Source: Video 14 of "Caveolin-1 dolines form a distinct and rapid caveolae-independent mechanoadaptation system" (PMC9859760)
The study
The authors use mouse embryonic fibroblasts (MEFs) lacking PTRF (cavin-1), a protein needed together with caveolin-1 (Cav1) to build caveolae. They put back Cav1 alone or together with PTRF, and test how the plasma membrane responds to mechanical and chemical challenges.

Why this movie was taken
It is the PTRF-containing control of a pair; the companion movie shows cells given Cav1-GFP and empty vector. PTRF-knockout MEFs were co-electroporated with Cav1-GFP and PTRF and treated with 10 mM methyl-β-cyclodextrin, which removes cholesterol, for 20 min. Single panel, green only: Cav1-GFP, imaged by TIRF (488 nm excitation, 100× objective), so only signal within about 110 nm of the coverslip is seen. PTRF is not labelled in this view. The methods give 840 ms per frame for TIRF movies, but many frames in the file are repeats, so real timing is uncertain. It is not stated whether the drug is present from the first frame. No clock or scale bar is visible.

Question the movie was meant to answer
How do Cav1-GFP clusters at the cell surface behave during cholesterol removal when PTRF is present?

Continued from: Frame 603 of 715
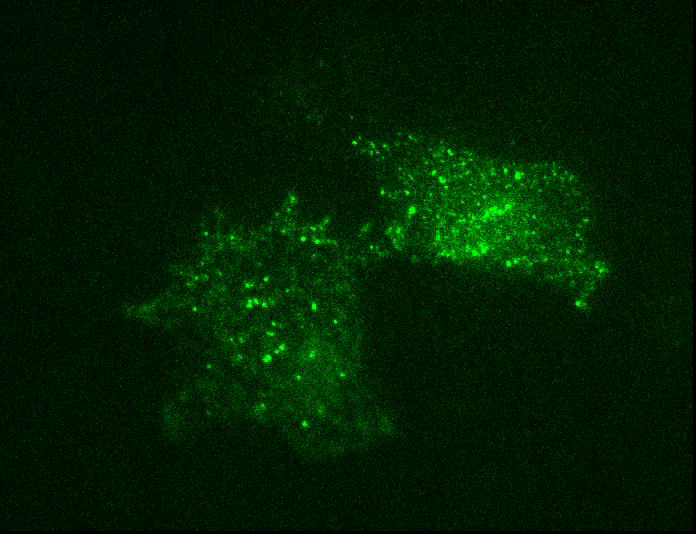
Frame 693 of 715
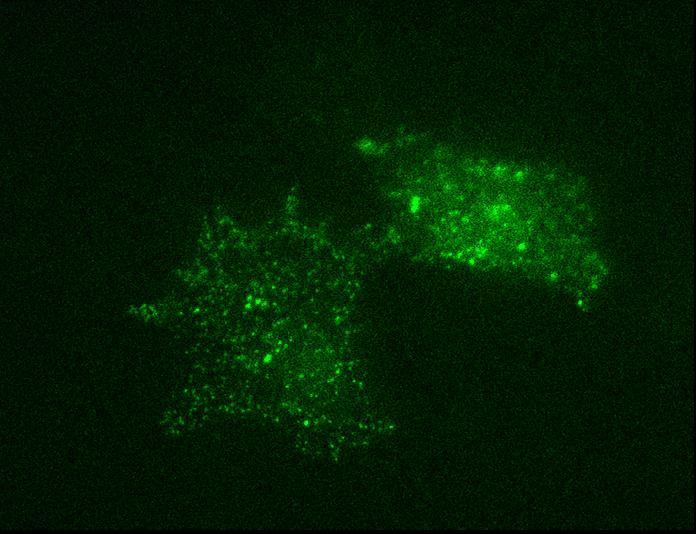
The lower cell still holds a dense population of small Cav1 clusters, which return as sharp puncta from the cell contact to the far lobe and re-bead the pointed projection. They come back together about two thirds through the interval, within a couple of frames, far too quickly and widely for caveolae to be rebuilt from dispersed Cav1. The clusters were therefore probably hidden by focus or membrane lifting, not lost. The far lobe and inner margin stay sharp afterwards, while the part nearest the contact softens again. The spots beside and below the haze persist throughout, consistent with long-lived tethered carriers or caveolar clusters.

At the same instant, the upper cell's puncta blur. A step in focus or tilt that affects the two cells oppositely explains both, so the upper cell's softer look is not evidence of coat loss. Near its contact-side margin, one spot gains a resolved neighbour before this step. The pair then swells into one bright, elongated body just as focus changes, and later shrinks somewhat; clustering is therefore real, but the apparent fusion is probably blur or a change in depth. Clusters remain abundant, compatible with PTRF stabilisation, but cholesterol's effect is unproven.

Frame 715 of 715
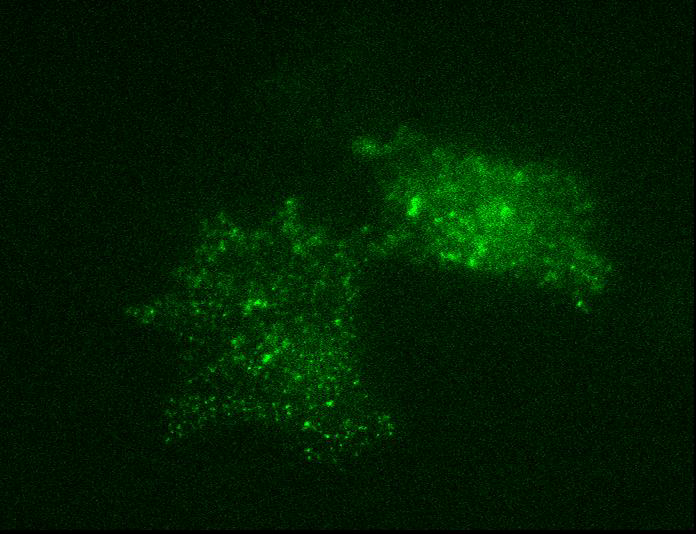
Cav1 ends the movie still clustered, although its fine puncta are now resolved mainly in the lower cell's far half. The upper cell's puncta soften further, and the lower cell's half nearest the contact blurs as well, while the far lobe and lower margin stay sharp. This graded pattern across both cells fits a tilted or drifting focal plane, or uneven membrane contact, better than caveolae dissolving in one cell. A few sharp puncta reappearing beside the upper cell's centre at the end support that.

Larger Cav1 bodies persist through the blur. The elongated body near the upper cell's contact-side margin holds its place, but a bright spot near the opposite side of its centre fades, perhaps as a carrier moves deeper. At the lower cell's docking site, separate spots become a continuous-looking short row, and the spot beside the haze briefly elongates; blur could mimic fusion in both. Overall, clusters regroup without lasting, general loss, compatible with PTRF stabilisation, but unknown drug timing and no comparison with cells lacking PTRF leave cholesterol's effect unproven here.

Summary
From other work, Cav1 oligomers and PTRF (cavin-1) together build cholesterol-rich caveolae, and cholesterol removal can flatten them and send cavin-1 into the cytosol in adipocytes, while Cav1 protein itself is stable [PMC3321009]. Here, PTRF-knockout fibroblasts given both proteins concentrated Cav1-GFP in hundreds of small surface puncta plus a few larger bodies, over a diffuse haze (frame 1). I give frame numbers because real timing is uncertain.

Small puncta turned over throughout, while larger bodies repeatedly gathered and loosened. The upper cell's circled structure grew from a smaller spot already in place by 47, was large by 73 and became separate puncta by 117; bright Cav1 later returned there. The lower cell's circled structure was clear by 367 and had broken up by 397. Neither left an obvious halo of released Cav1. Beside the lower cell's haze, spots formed beaded rows around 267, 449 and 523.

Fine puncta blurred in the lower cell around 267–289 and 603–661. They came back quickly near 293, with the inner margin lagging until about 397, and again at 661–663, when the upper cell blurred at the same instant. Focus or membrane-contact changes explain most of this. Both cells stayed spread, with only local edge changes.

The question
The movie answers partly. With PTRF present, Cav1-GFP clusters remain abundant but dynamic: small puncta turn over, and larger ones gather, break into pieces or disappear (73–117, 367–397, 449–523). I saw no lasting, general conversion of puncta to diffuse signal; the haze level stayed nearly flat, and the sudden recoveries argue against permanent coat loss in the lower cell. The upper cell's final blur (715) never resolves, and the lower cell's contact side is soft again, so some late loss there cannot be excluded.

The companion movie without PTRF, also with drug, circles a body that breaks up in a similar way, so splitting is not unique to cells lacking PTRF in these examples. Over 120 file frames, the puncta pattern kept a similarity to itself of about 0.11 here and 0.06 in that companion, against 0.44 and 0.20 in the untreated movies with and without PTRF. This would fit faster turnover after cholesterol removal, but each is a single field with different brightness, cluster size and focus stability, and the real frame rate is uncertain.

This is compatible with PTRF stabilising caveolae, but does not show that PTRF is responsible or that cholesterol fell. Drug timing is unstated, PTRF is unseen, and single caveolae, clusters and endosomes cannot be separated.

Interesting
First, Cav1 spots repeatedly formed beaded rows at one site beside the lower cell's haze (267, 449, 523). This could mark a docking site or cytoskeletal track. I am fairly sure of the recurrence, unsure of the cause. Co-imaging actin and microtubules, then depolymerising each, would test it.

Second, a bright Cav1 body near the upper cell's centre lasted from frame 1 to about 523, dimming to roughly half around 181 and later gaining lobes, before becoming a row by 603, while other large spots came and went. It may be a docked endosome or tethered caveolar cluster; I am moderately confident it is longer-lived. EHD2, PTRF and endosome markers, plus correlative electron microscopy, would distinguish these.

Third, fine puncta blurred and recovered by region, and at 661–663 the two cells switched sharpness in opposite directions at once. I am confident that this step is focal or tilt, because surviving puncta broadened as they lost contrast and then sharpened together. Slower regional blurring could still include real changes in membrane–coverslip distance. A uniform membrane dye in simultaneous TIRF, with focus lock, interference reflection and untreated cells, would separate them.

